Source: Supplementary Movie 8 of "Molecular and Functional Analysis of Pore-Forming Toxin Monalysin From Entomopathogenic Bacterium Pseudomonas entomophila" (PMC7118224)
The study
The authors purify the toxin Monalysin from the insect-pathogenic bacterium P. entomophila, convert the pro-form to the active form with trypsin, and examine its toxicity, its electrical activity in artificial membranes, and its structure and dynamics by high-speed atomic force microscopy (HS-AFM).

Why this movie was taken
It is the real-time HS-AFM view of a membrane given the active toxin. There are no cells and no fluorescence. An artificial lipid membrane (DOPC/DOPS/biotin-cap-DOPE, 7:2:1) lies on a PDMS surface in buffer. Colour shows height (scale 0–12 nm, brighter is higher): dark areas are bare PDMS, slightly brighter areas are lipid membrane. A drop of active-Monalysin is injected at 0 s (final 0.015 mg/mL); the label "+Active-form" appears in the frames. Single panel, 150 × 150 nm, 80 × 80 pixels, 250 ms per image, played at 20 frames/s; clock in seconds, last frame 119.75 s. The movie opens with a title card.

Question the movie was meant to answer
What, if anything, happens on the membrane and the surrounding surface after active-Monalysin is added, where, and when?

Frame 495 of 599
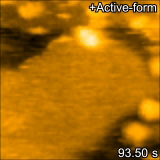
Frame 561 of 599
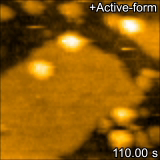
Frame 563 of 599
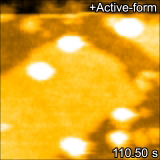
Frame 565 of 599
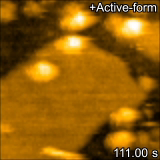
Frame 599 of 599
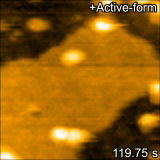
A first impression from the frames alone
On-sheet particles reach a higher absolute height than PDMS particles and show no clear step down, suggesting they sit on the lipid rather than sink into it. Seen: at 110.00, 115.00 and 119.75 s, the apex and on-sheet objects reach near the top of the height scale, whereas the separate PDMS object beside the lower flank peaks lower. The on-sheet objects show no obvious lasting drop in the sampled images. Inference: if the particles are of one kind, the extra height resembles the membrane step being added beneath them, as for surface-docked or prepore-like complexes. Known β-barrel pore formers can lose protrusion on insertion, although some do so only slightly. This matters because the movie is titled insertion. Clipping near 12 nm, different particle types and compressible lipid are caveats.

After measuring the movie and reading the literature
Toxin stays tall on lipid; docking not shown
Three of three tracked toxin particles on the lipid sheet stood about 6 nm above it without a lasting drop while measured, but they were not consistently taller than particles off the sheet by the thickness of the membrane, so the film cannot show that they merely sit on the surface rather than being inserted.

The tests that would settle docking against insertion (raw heights from contact, a locked mutant, simultaneous current) cannot be run from these files.

The first reader saw that particles on the lipid sheet look higher than a particle on PDMS and never drop. The second part holds: 3 of 3 tracked particles show no lasting fall, and the test finds every injected 1-nm drop. The first part holds only partly. Green is linear in height. On-sheet particles peak at 10.7-11.7 nm and the named PDMS particle at 9.6 nm, but this is 1 of 3 off-sheet bright particles: F overlaps the on-sheet range and R reached 12.0 nm.

The inference does not follow. If one kind of particle were simply lifted by the membrane, protrusion above lipid and above PDMS would be equal. Instead particles protrude 5.8-6.3 nm above lipid and 8.3-8.7 nm above PDMS (2 particles), the result the reader said would refute the idea. It does not prove sinking, because the PDMS particles are poor references: too tall for a single active ring (5.1-5.3 nm on mica), and similar low objects were there before toxin. When one bright particle vanished at 107 s, an object about 4 nm high remained. A pedestal is inferred from that one case.

Movie 10 has a cleaner support and speaks partly for the reader. Molecules on mica stand 4.5-5.0 nm; those on the 4.1-4.5-nm bilayer stand 6.6-6.9 nm above it. Height is kept, even increased, on lipid. The paper says so: 6.1 nm above lipid, slightly more than on mica, no significant structural change. Height alone cannot separate a docked ring from a pore with a protruding cap. Lysenin, the nearest other toxin I opened, has two forms differing by about 2.5 nm.

One side result deserves a look. In Movie 10, 1 of 14 track segments fell from 7.5 to 5.8 nm around 16.0 s and stayed near 6 nm, while its neighbour did not change. The paper infers a ~7 to ~6 nm transition from two histogram peaks; this may be one. Against it: a single case, a small shift in position, a summed height lower by a quarter, and other tall particles that stay tall. Supplementary Figure 9, from that movie, was not viewed.

Verdict: no drop confirmed in 3 of 3; higher absolute height only partly; docking not supported; inserted versus docked open.

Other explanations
1. Docked, not inserted, rings, about 35%. For: no drop in 3 of 3; in Movie 10 the bilayer adds its full 4.4 nm and more. Against: in Movie 8 protrusion above lipid is smaller than above PDMS, the reader's own refuting result; a drop within 250 ms of contact would be missed.
2. PDMS particles are another species (undissociated pro-form, stacked protein, debris), about 20% as the sole cause of their height. For: 8.3-8.7 nm lies between single ring (5) and pro-form (14). Against: R left a 4.1-nm remnant (1 case). This also breaks the comparison.
3. Display clipping, about 10% as main cause. It limits A, C and U (particle on the upper-right sheet); B is at >=11.8 nm in 2% of frames, C2 in none.
4. Baseline shifts hide or mimic steps: real at frames 540, 554, 563; large ones were excluded in a check.
5. Tip doubling about 480-541 affects A's earlier trace, not B or C.

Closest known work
Nearest opened: PMC7118224 (source). Same movie, same 6.1-nm protrusion and no structural change. Left as new: only the time test on 3 particles, the failed PDMS comparison, and one height step in Movie 10.
PMC4865846, lysenin (opened passages): tall and short oligomers on lipid differing by ~2.5 nm, read as prepore and pore; populations, and a drop unlike A-C here.
PMC5016661, actinoporin FraC (opened passages): AFM of wild-type pores and a disulfide-locked prepore mutant on bilayers, the control missing here; alpha-type toxin.
PMC9884259 (streptolysin O, HS-AFM), PMC4714976 (perfringolysin O height loss), PMC5133593 (intermedilysin collapse): search abstracts only; different family.
PMC9724662 (C. perfringens beta-toxin octamer pore with a cap): abstract only; suggests protrusion alone does not mean docking. The monalysin crystal/cryo-EM paper was not found.

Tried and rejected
First height conversion overflowed 8-bit values, discarded. Simple nearest-peak tracking lost particles at scan jumps and gave false drops; replaced by drift-registered tracking. F's dips at 571 and 584-587 and B's at 554-557 are treated as tracking or baseline losses. R's fall at 549 was not counted as insertion: a 5.5-nm loss with a faint remnant is best read as departure. Movie 9: no lasting step (the dip in frame 30 is transient). In Movie 10 several other segments passed the shuffle threshold with small rises of 0.2-0.4 nm, so passing it alone is not proof of a protein step; the 1.5-nm case stands out by size.

